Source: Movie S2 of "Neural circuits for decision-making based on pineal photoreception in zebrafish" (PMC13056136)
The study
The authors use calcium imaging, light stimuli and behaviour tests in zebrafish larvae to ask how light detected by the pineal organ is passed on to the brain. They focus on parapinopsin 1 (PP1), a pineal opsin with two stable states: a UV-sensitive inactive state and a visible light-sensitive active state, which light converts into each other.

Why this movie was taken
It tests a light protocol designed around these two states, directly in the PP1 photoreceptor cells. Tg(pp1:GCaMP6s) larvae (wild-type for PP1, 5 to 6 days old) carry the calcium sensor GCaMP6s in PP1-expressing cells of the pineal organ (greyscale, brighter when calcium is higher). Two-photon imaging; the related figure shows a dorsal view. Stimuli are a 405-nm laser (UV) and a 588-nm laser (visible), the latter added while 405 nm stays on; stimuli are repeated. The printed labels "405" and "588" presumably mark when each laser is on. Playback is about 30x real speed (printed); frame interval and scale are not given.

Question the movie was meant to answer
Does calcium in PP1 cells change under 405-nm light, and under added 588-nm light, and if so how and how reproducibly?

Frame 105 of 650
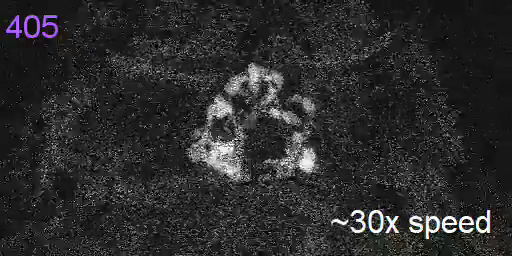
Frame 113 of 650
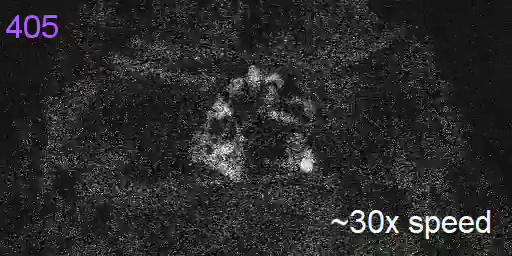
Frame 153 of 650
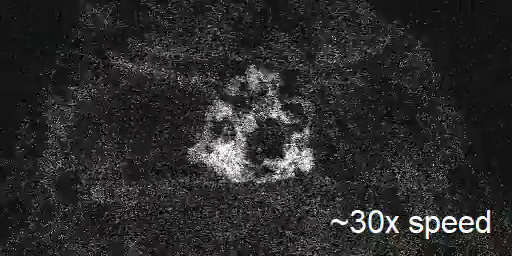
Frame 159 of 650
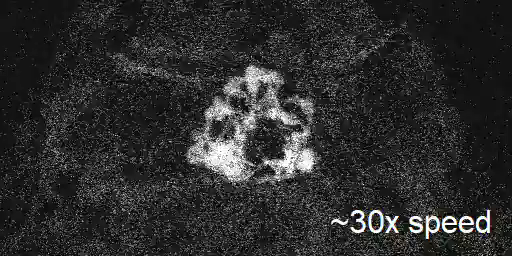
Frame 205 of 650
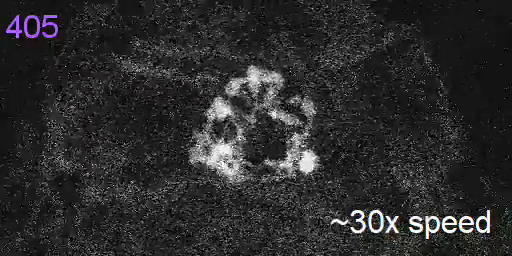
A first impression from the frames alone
Fast, complete calcium recovery after UV without added visible light, although active PP1 is a stable pigment state. Seen: the cluster stays low at 149, is clearly brighter at 153 just after the 405 label goes, and is nearly full at 159. The same happens at 253 and 260. The rise takes fewer frames than the fall at UV onset (100 to beyond 112). Known: active PP1 is stable and does not bleach, so UV offset alone should not return it to the UV-sensitive form. Inference: either signalling by active PP1 is silenced quickly (kinase and arrestin) while the pigment stays active, or the blue-like two-photon scan reverts it. These leave different pigment states behind: a hidden, silenced active pool or a reset one. The movie cannot tell them apart.

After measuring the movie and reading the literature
Pineal cells reset quickly after ultraviolet light
In the one zebrafish larva filmed, calcium in the pineal light-sensing cells climbed back fully within about 10 to 16 seconds after both ultraviolet exposures that ended, without any added visible laser; the laboratory had already shown recovery from brief ultraviolet flashes and that a kinase speeds it.

The decisive tests, recording without the scan or without kinase and arrestin after long ultraviolet light, are missing from this movie and cannot be run on it. So the event is seen; its cause is inferred.

Parapinopsin 1 is a light sensor with two stable forms. Ultraviolet light makes the active form, which lowers calcium in the pineal cell; visible light turns it back. The first reader asked why calcium returns after ultraviolet light ends with no visible laser on.

The event is real in 2 of 2 ended exposures and 16 of 16 patches of one fish. The cluster regained its earlier level about 9 and 15 frames after offset, roughly 10 and 16 seconds. Background is flat, and drift is negligible. The rise is faster than the fall, as the reader said, but display clipping exaggerates this: in rarely clipped pixels it is clear at the second exposure and marginal at the first.

The paper plots it. Fig. 1D shows both recoveries in the mean of five fish, and I found no comment on their speed or cause in PP1 cells. In Fig. S2, fish lacking the pigment (n=10) show only a small slow change and no comparable rebound, so a sensor artefact is unlikely. Figs 2 and 3 show the signal also returning in downstream neurons.

Two mechanisms were left open: silencing by kinase and arrestin, or reversion by the blue-like scan. Shen and colleagues (2021) minimised scanning, followed recovery in the dark after brief flashes, and found that knocking down the kinase GRK7a slowed it markedly. I therefore favour silencing, at about 70%, with some scan reversion. Three things count against confidence: their flash lasted under half a second, not 53 seconds; a review by the group says shutoff is slower in strong light; and the source paper itself draws the scan converting pigment both ways. My kinetic simulation supported neither mechanism.

The pigment state left behind is unresolved. The second fall is slower than the first, which would suit a leftover silenced pool, but the third is not clearly slower than the second, amplitudes hold, and the five-fish mean shows no obvious slowing. The authors already propose such a pool in the Fig. S2 legend.

In sum: a sound observation, already plotted and largely anticipated by the same laboratory, so of low interest as a discovery.

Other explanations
1. Scan photoreversion as main cause, about 20%. FOR: Fig. 1A arrows; the scan is described as blue background light and never stops here. AGAINST: recovery with scanning minimised after flashes; XYZT imaging was chosen to reduce laser effects. The two-state simulation also failed on the 588-on rise (0 of 64 sets). A partial role is likely.
2. Downstream channel or calcium feedback sets the recovery time, about 8%. FOR: fall and rise differ; calcium creeps up during UV (29 to 35); the 588-on rise is slower (half-time ~6.6 frames against 3.9), which neither simple pigment model produced. AGAINST: kinase knockdown changes recovery. It probably shapes the rates.
3. Sensor or optical artefact of 405 nm, below 2%. PP1-/- fish with the same sensor (n=10, mean trace) show only a small gradual change and no fast rebound; movie background is flat.
4. Another opsin, below 2%: only residual responses in PP1-/- fish.

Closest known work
PMC7881645 (opened), nearest: PP1 cells, GCaMP6s, 405 nm; dark recovery with scanning minimised, slowed by GRK7a knockdown. Differs: ~450-ms flash; pigment state left behind not measured. What is left as new: only the recovery time after ~50 s of UV under continuous volume scanning, which Fig. 1D already plots.
PMC13094114 (opened), review: kinase and two arrestins inactivate PP1, slower in strong light; the scan sets an equilibrium. It cites Shen 2025 (PMC11803233), which could not be opened, so that primary evidence is unchecked.
PMC3031554 (opened), lamprey: beta-arrestin ends signalling and may remove stable photoproduct. Different species.
PMC8097317 (abstract only): lamprey parapinopsin switched by 405 and 525 nm in an optogenetic setting.

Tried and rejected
1. Slower 588-on rise as evidence against scan reversion: simulated ratios never reached 1.5 in either the two-state (0 of 64 accepted sets) or the silenced-pool model (0 of 58), so it favours neither. Few sets and a static readout: a weak test.
2. Slower later falls as proof of a silenced pool: one fish, confounded, no progression to the third fall.
3. Overshoot as a rebound: first baseline still rising.
4. Equal amplitudes as proof of fully reset pigment: UV may recycle silenced pigment, and compression would hide a loss.
5. Strong 'rise twice as fast as fall' claim: at UV1 it is marginal without clipped pixels.
6. Movie S1 as control: not a PP1-cell time series.

